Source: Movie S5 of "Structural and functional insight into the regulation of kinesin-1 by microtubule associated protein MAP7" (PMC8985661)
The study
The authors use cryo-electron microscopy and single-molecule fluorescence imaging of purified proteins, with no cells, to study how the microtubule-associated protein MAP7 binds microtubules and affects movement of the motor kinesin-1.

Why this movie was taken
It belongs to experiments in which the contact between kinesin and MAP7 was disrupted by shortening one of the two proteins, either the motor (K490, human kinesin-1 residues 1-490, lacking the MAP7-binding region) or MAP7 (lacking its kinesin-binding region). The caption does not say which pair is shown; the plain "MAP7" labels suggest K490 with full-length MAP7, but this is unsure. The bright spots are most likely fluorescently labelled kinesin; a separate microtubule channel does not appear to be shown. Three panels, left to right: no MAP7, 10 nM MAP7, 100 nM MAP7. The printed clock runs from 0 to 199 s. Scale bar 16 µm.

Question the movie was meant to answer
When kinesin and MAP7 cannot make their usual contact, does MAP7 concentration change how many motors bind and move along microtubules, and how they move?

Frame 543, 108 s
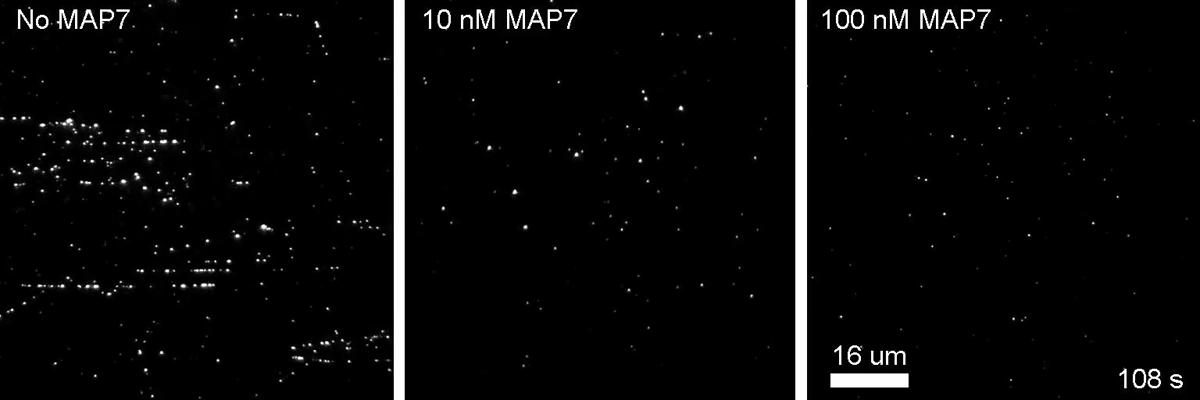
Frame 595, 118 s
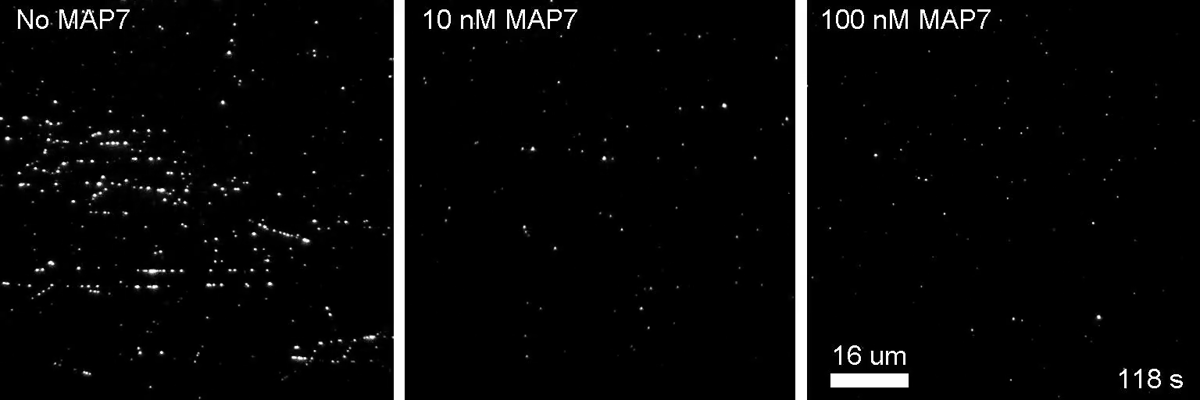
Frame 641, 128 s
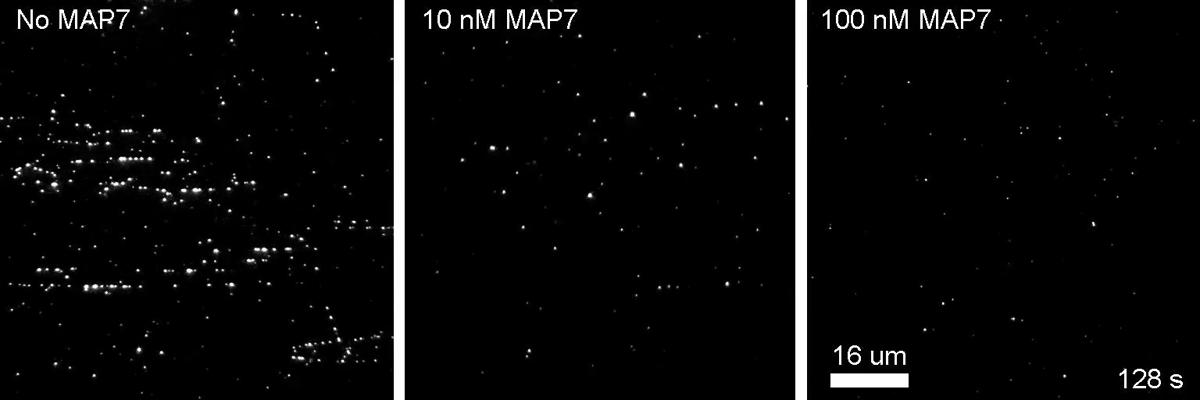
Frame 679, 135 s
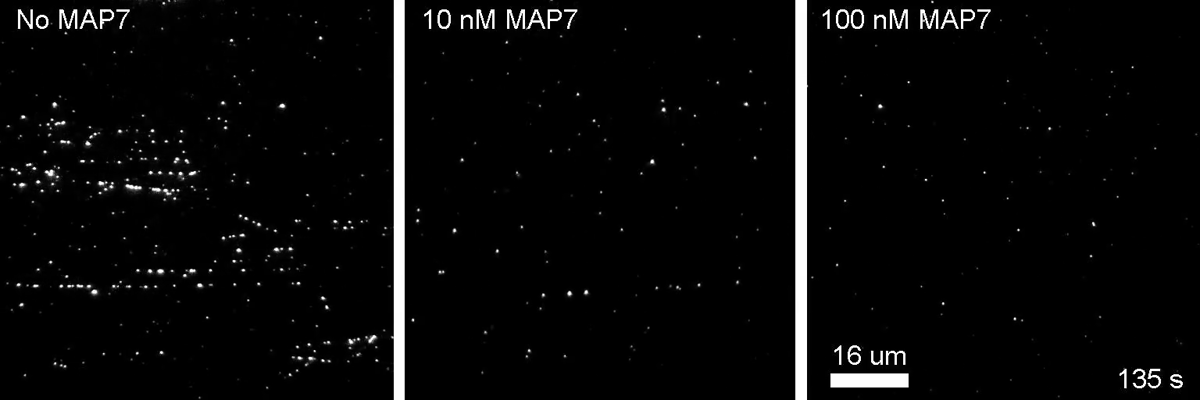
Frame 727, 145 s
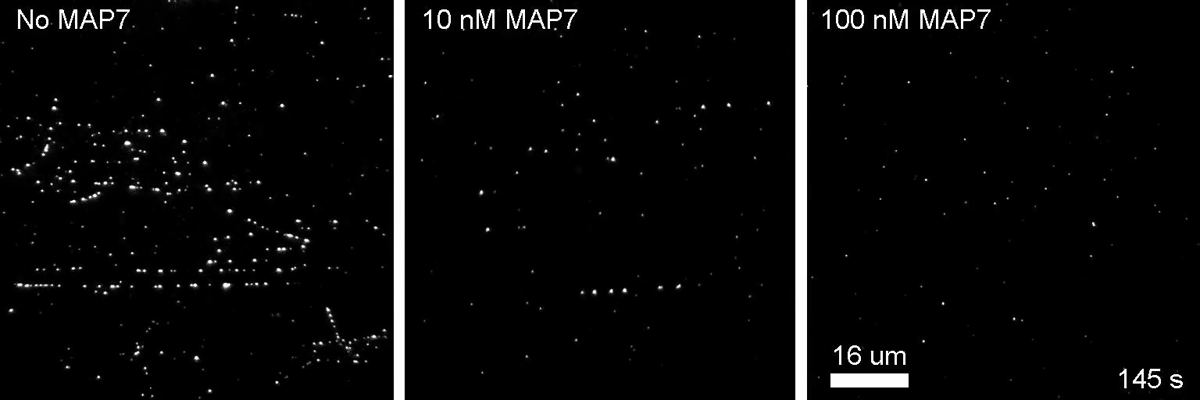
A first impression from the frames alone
Two neighbouring crowded tracks empty from behind together, as if fed from a limited entry zone and not by uniform landing. Seen: the rear of both long rows recedes at about motor speed (roughly 0.8 µm/s between 102 and 108 s, and again after 183 s), leaving a long bare stretch that stays nearly empty for seconds, although no MAP7 is present. Inference: if motors landed evenly along an exposed lattice, the stretch behind a departing file should refill everywhere at once. A sharp receding rear suggests that most motors enter upstream, outside or at the edge of the visible track, or that landing comes in bursts. The near-simultaneous lapse on two tracks suggests a shared cause, such as a common bundle or junction, a local change in motor supply, or an upstream segment leaving the imaging depth. The notes record the lapse after 183 s but not its recurrence or what it implies for reading motor number as landing rate.

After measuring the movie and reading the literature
Empty stretches behind motors look like chance gaps
On two microtubules the rear of the line of kinesin motors does draw back at walking speed, but motors land all along the tracks at an apparently steady random rate, so the bare stretches are the chance gaps expected near the end where the tracks begin, with no sign of a special entry zone and no detected link between the tracks.

Limits first. The microtubules are unlabelled, fig. S8 could not be opened, and no other movie gave a clean repeat: of five Movie S6 rows, traffic rose clearly along one, and two have starts piled up where the drawn line begins.

The reader saw the rear of two crowded kinesin rows draw back at motor speed with no MAP7 present, and inferred that motors enter upstream or in bursts, perhaps with a shared cause.

The retreat is real on both rows. Kymographs show parallel streaks running leftwards at a median 0.82-0.84 µm/s. When no motor lands upstream for a while, the last one walks away and the bare stretch grows, to about 9-12 µm near 102-114 s and 14-15 µm after 181 s. But 14 and 12 such gaps open on the two rows in 200 s, and the longest on each lies outside the named times.

The inference assumed uniform landing would refill the bare stretch at once. It need not: landings come about once every 1.3 s over the first 35 µm (raw count), while motors clear about 0.8 µm each second, so chance gaps of many µm must occur upstream.

Where do runs start? My first count was flawed: a third to a half of starts were broken tracks resuming. With these removed, 19 of 103 (upper) and 21 of 93 (lower) starts fall in the first sixth of the zone measured; the same tracker finds about 23% in simulated uniform landing and about 72% in a simulated entry zone. Traffic past successive points climbs on six of six S5 rows, where entry-zone simulations level off early. Starts thin out downstream in the extra rows (p below 0.02 in three of four), but uniform simulations thin out too.

Gap lengths agree: observed medians are 6.7 and 6.3 µm, uniform landing gives 7.5 and 7.7, entry feeding about 3. The lower row falls just below its 5-95% range (6.4-9.3), meaning gaps slightly shorter than chance, opposite to the claim.

The two rows are not detectably linked: gap correlation 0.06, influx correlations slightly negative, joint gaps at chance rate. Simulated shared shut-offs raise the correlation only to about 0.23, so weak coupling cannot be ruled out.

The nearest paper opened, PMC6139881, states the principle: random attachment plus directed transport gives a near-linear rise from the minus end, the antenna effect. The source paper plots this condition (Fig. 3B) and, in passages read, does not discuss gaps. Seen: start positions, traffic and gaps. Inferred: polarity and random landing as the cause. The finding is ordinary.

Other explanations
1. Most motors enter at or beyond the upstream edge. Predicts about 72% of starts in the first 30 px; measured 19 of 103 and 21 of 93. Crossings climb on 6 of 6 rows, and gaps are longer than entry feeding gives. About 1%. A small excess upstream on single rows (y220: 35 of 81 starts in the first fifth; uniform simulation 24 of 66, entry 52 of 65) is not excluded.

2. Bursty landing. Predicts Fano above 1; measured 0.51-0.98 on raw starts, which include fragments and so are a weaker test. About 3%.

3. Shared supply, bundle or junction. No correlation on this one pair, but power is low: two shared 15 s shut-offs give r = 0.23 on average (-0.06 to 0.51), independent rows -0.23 to 0.26. Weak or rare coupling not excluded. About 3%.

4. Upstream segment out of the imaging depth. Streaks look dimmer beyond x about 300, but lowering the threshold from 35 to 20 adds at most 3 crossings near that end, and fading would not make a front recede at motor speed. About 3% as main cause; minor contributor possible.

5. Spliced or dropped frames: streaks run straight through the windows. Not supported.

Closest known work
Nearest: PMC6139881 (opened in passages), a kinesin-1 crowding model. It states that at the minus end density should rise approximately linearly to a plateau by an antenna effect, from random attachment, detachment and driven transport, with slope proportional to attachment rate. Same: mechanism and ramp. Different: theory, and with run length about 1 µm its ramp is short; here runs are long and the ramp spans tens of µm. Left as new: only gap lengths and start counts on six rows of one movie.

PMC7018031 (opened in passages): kinesin-II at high density in TIRF, by image correlation. Same: crowded motors. Different: minus-end gaps not addressed in passages read.

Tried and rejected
Entry zone: rejected with simulated positive controls. Bursty landing: no excess variance. Coupled rows: none detected, low power. Raw start uniformity: demoted because fragments contaminate it. The S5 extra rows in a check were tracked in the wrong direction (chosen by track count) and are discarded for a check. S6 rows: some drawn lines start at the panel edge or inside the track, so starts pile up in the first fifth (y257: 13 of 26; y215: 18 of 35) and could also look like entry feeding; not counted either way. One script gave no output.

